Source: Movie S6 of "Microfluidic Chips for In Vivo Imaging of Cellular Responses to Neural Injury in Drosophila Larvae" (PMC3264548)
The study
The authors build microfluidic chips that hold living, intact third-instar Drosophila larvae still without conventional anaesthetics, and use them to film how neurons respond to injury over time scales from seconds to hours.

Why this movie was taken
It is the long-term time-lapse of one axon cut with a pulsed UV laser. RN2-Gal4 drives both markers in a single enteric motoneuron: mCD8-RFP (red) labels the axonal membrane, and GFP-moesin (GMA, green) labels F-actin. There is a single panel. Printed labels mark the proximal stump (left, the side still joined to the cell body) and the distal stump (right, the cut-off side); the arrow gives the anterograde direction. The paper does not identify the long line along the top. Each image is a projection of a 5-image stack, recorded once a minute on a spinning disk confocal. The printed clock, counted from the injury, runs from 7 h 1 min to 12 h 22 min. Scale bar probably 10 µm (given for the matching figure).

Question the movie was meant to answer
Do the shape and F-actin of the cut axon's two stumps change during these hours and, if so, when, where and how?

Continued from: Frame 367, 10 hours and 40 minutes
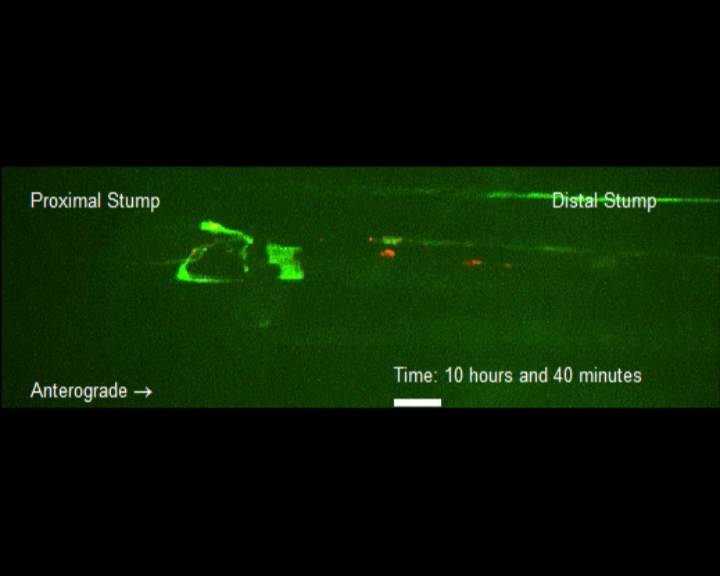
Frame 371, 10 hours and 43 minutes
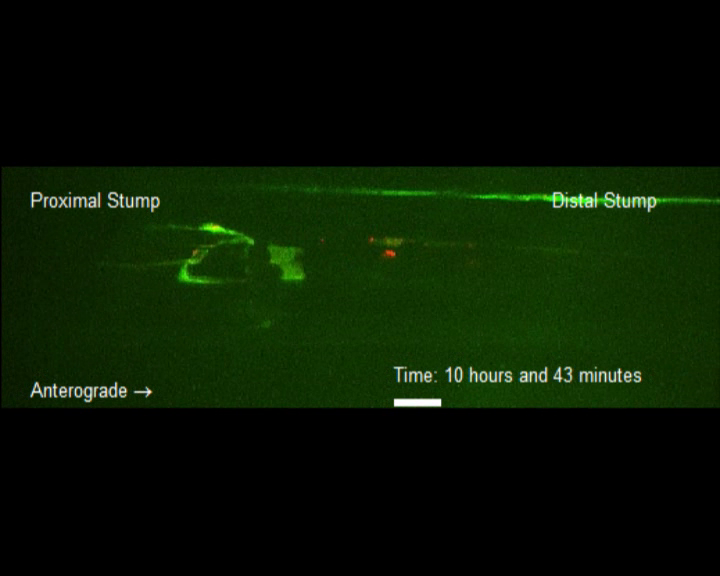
Neither stump convincingly remodels in these three minutes; a refocus to another depth instead reveals processes that were hidden. GFP-moesin falls in every ending by 10 h 41 min, and then partly recovers as the uncut line brightens, so this is not F-actin loss and regrowth. The detached-looking bulb keeps its notched shape and place.

On the proximal side, a thin process again extends from the spindle's blunt end toward the cell body. The tail was therefore not withdrawn completely: its thick part may have thinned or emptied, but a fine process persists. The process carrying both markers from the parent-side membrane spots to the spindle's distal point also returns, supporting a separate link to the parent axon. The beaded strand toward the shaft fades in the same step, which fits a bridge whose visibility depends on depth.

The farther distal beads fade together while the two nearest the gap remain, giving no evidence of clearance.

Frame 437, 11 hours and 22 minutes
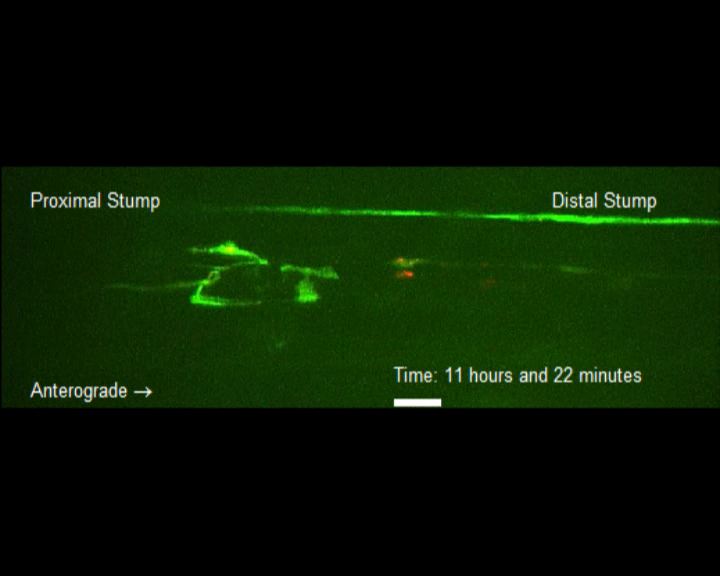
The proximal stump's detached-looking bulb splits its mass between two lobes. From about 10 h 49 min its distal-facing corner draws out into an arm that, allowing for drift, gains 3-4 µm anterograde. The block becomes a T by 11 h 9 min, then its stem narrows to a faint neck by 11 h 16 min, with little further change. The lower lobe stays in place and shrinks, so cytoplasm probably flowed into the arm. Cortical contraction could pinch the neck while actin-driven protrusion extends the arm, but neighbouring cells might also squeeze it.

The bulb is probably not detached after all. A very faint GFP-moesin line runs from the thin shaft to the lower lobe, just above background from about 10 h 44 min and somewhat clearer by 11 h 22 min. A fine tether may have survived the bulb's advance, although reconnection is possible. The spindle raises a small bump by 11 h 2 min; refocusing may contribute.

In the distal stump, the bead that had been approaching the larger upper swelling leaves its place between 11 h 15 min and 11 h 16 min. In the same minute a bright membrane spot appears on the swelling, more than 2 µm away, while the neighbouring fragments and the uncut line hardly change. The bead has most likely snapped onto, or into, that swelling, perhaps pulled by a strand or by a phagocyte.

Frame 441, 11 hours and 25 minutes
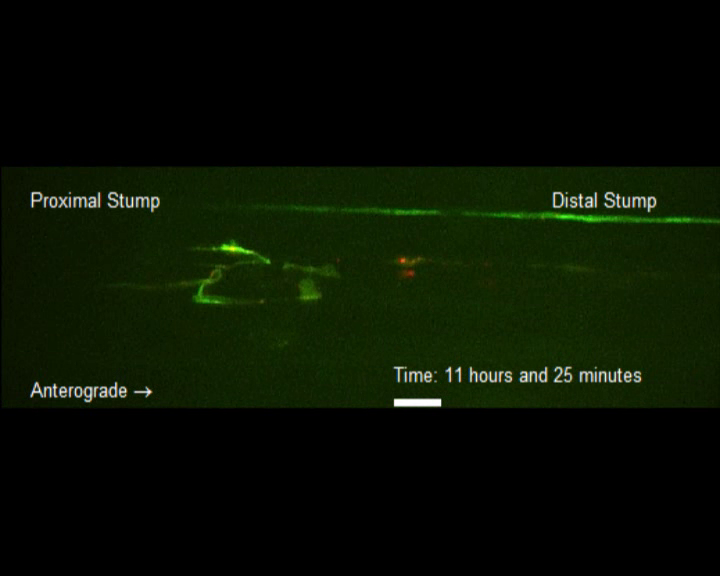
Neither stump visibly remodels in these three minutes. GFP-moesin falls sharply by 11 h 23 min and partly recovers by 11 h 25 min, but the uncut line and the background follow the same course, so a change in signal level or depth explains this better than F-actin breaking down and reassembling. The two-lobed bulb keeps its arm and lower lobe in place, so the redistribution between them has probably paused.

With GFP-moesin dimmer, the proximal stump's membrane layout is easier to read. mCD8-RFP lines a small loop on the parent-side process around a darker centre, perhaps a folded process or a hollow swelling, and marks a spot at the tip of the thin shaft. Several micrometres without visible membrane marker separate that tip from the lower lobe, but a barely detectable GFP-moesin line still crosses them, so a fine tether probably persists.

In the distal stump, membrane marker on the upper swelling shifts between a spread patch and a single spot while the larger fragments stay put. The bead that vanished from beside it does not reappear despite the change of signal, which supports its merger with the swelling. Clearance is still not evident.

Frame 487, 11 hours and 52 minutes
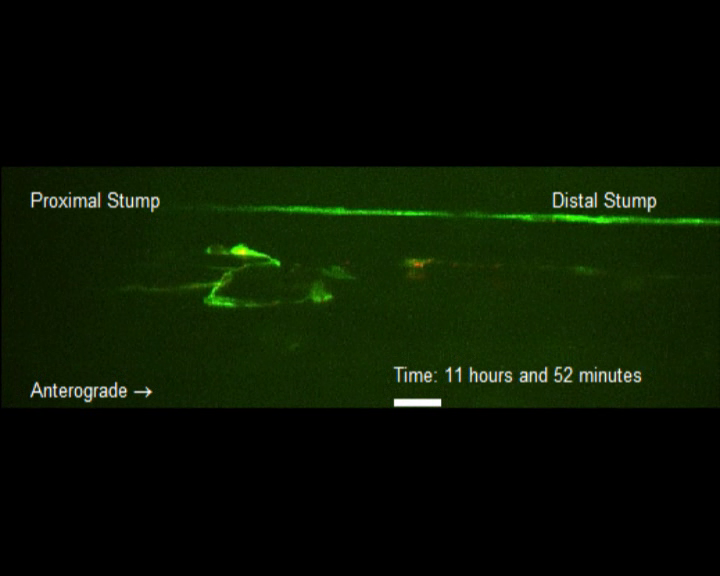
The proximal stump redistributes material within its endings and strengthens the fine link to its far bulb. The GFP-moesin-labelled strand from the thin shaft to the lower lobe, barely detectable earlier, becomes distinct from about 11 h 38 min and spans the whole distance by 11 h 52 min. A tether that persisted and is now refilling fits best, though a better focus may help and an earlier break with reconnection cannot be excluded.

Allowing for drift, the upper arm loses 5-6 µm from its cell-body-facing end, mostly between 11 h 29 min and 11 h 43 min. Its front gains less than 1 µm, so this is rear withdrawal rather than advance, probably through cortical contraction or cytoplasmic drainage.

By 11 h 52 min the spindle's thin tail swells into a dim-centred pouch outlined by GFP-moesin. Local inflation with a cortical actin shell would fit. The nearby membrane loop narrows, as a collapsing hollow would.

In the distal stump, the lower bead loses about two thirds of its mCD8-RFP signal by 11 h 50 min but keeps its GFP-moesin, while the upper swelling keeps both. Depth alone explains such a selective loss poorly. Its membrane may have been degraded, shed or passed on, or a membrane-rich part of it may have left the focal plane.

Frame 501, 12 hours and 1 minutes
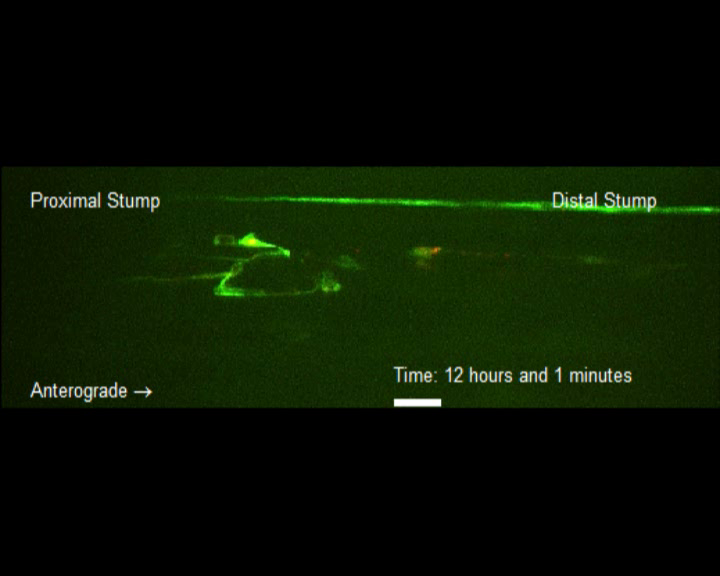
The proximal stump keeps its link to the far bulb and makes only small adjustments near it. The GFP-moesin-labelled tether persists from the thin shaft to the lower lobe throughout these nine minutes, so it is not a passing fluctuation, and its connection to the lobe becomes clearer by 12 h 1 min. A membrane-marked spot appears on it between 11 h 53 min and 11 h 58 min, possibly cargo or a local swelling. Its slight shift toward the lobe is too uncertain to establish transport.

The lower lobe becomes rounder and dimmer on top by 12 h 1 min, and the spindle more peaked, both consistent with minor cortical tension. The tail pouch keeps its GFP-moesin outline and becomes boxier, supporting a stable hollow with a cortical actin shell. The membrane loop is still open, so its narrowing, which I likened to collapse, was probably a focus effect.

In the distal stump, membrane marker settles on the upper bead's distal-facing side after 11 h 53 min. The beads and faint linking strand remain, without evident clearance at twelve hours.

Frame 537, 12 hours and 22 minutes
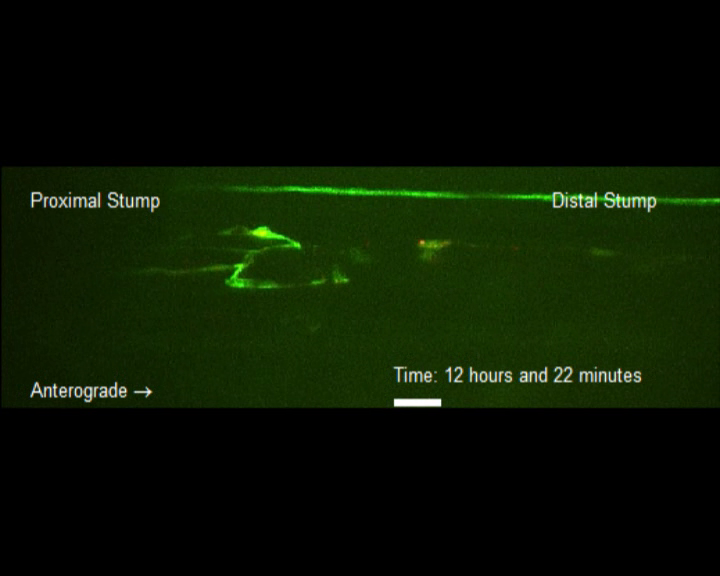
The proximal stump keeps its overall layout but gathers GFP-moesin within the tether into a short rod. The tether is still a curved strand reaching the lower lobe at 12 h 4 min. By 12 h 11 min a segment 2-3 µm long stands out just short of the lobe, and it then holds its place after allowing for drift. Actin bundling or local pooling of cytoplasm could do this. The last stretch to the lobe becomes faint, with a membrane spot remaining there until about 12 h 19 min, so thinning or breakage of the link is possible.

The lower lobe flattens as its upper part dims, and the tail pouch fades and narrows after 12 h 15 min. The pouch was therefore less stable than I suggested, and probably drains or collapses, although depth may contribute.

Neither ending advances. The distal beads persist, the lower one now showing GFP-moesin with little membrane marker; on the upper swelling, marker moves to the gap-facing side, but such patterns have flickered before. Over five hours, the proximal stump has remodelled repeatedly in bursts. The distal stump has remained fragmented debris, yet fragments near the gap have slowly drawn together and at least one has joined a neighbour, without whole fragments being evidently cleared.

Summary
A motoneuron supplies its axon from the cell body, so cutting it leaves a proximal stump that can remodel and a distal stump that cannot be restocked. mCD8-RFP reports membrane; GFP-moesin reports F-actin, plus some unbound reporter. At 7 h 1 min the proximal stump has swollen endings, while the distal stump is already beaded. At 7 h 10 min one proximal ending raises a lobe within a minute and drains into it. The lobe lengthens in bursts, to about 10 µm by 7 h 46 min, 14 µm by 8 h 26 min and nearly 20 µm by 9 h 32 min, becoming a bulb on a thin shaft. A second ending changes from round bulb to spindle, extending partly backward. At 10 h 13–19 min the first bulb moves about 5 µm and appears detached. It divides into two lobes by 11 h 16 min; a very faint tether to it is detectable from about 10 h 44 min and becomes distinct by 11 h 52 min. Reshaping continues to 12 h 22 min without further advance. Distal fragments near the gap slowly draw together.

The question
The movie answers partly. The proximal stump clearly changes shape, in bursts, near the cut: compare 7 h 1 min, 8 h 26 min, 10 h 2 min and 10 h 43 min. GFP-moesin moves with the endings, and outlines the shaft at 9 h 5 min and 9 h 52 min, but filament assembly cannot be separated from flow of reporter. Its front approaches the distal fragments without visibly bridging the gap. The distal stump rearranges more slowly. In its upper row, one bead moves about 3 µm anterograde between 8 h 12 min and 8 h 51 min, then joins a larger swelling at 11 h 16 min. In its lower row, the two leading beads close from 4–5 to about 2 µm between 8 h 26 min and 8 h 51 min and later look like one body, which loses most of its membrane marker, but not its GFP-moesin, by 11 h 50 min. Many other fragments are fainter or invisible by 12 h 22 min; repeated refocusing, and possibly bleaching, leave slow clearance or F-actin loss undecided.

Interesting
1. The outgrowth advances as a compact bulb while its shaft empties. It may move by cortical contraction and cytoplasmic flow rather than as a spread growth cone. The movement is clear, the mechanism a guess. Imaging labelled myosin II with a free cytoplasmic marker, and inhibiting myosin in the neuron, would test it.

2. The bulb appears detached from 10 h 19 min, yet keeps deforming, and a faint tether can be followed from about 10 h 44 min, brightening slowly. A very thin link probably persists and refills, though a break and reconnection in the first 25 minutes is not excluded. I favour persistence, with moderate confidence. Photobleaching or photoactivating a cytoplasmic marker on one side, with deeper stacks, would test continuity.

3. Distal debris is not static: beads converge and one merges with a swelling that retains GFP-moesin. Shortening membrane strands or phagocytes could gather them, and the GFP signal could be residual F-actin or trapped reporter. I am confident of the movement, but not of its cause. A second F-actin probe, labelled glia and an acid-sensitive membrane marker would separate these possibilities.

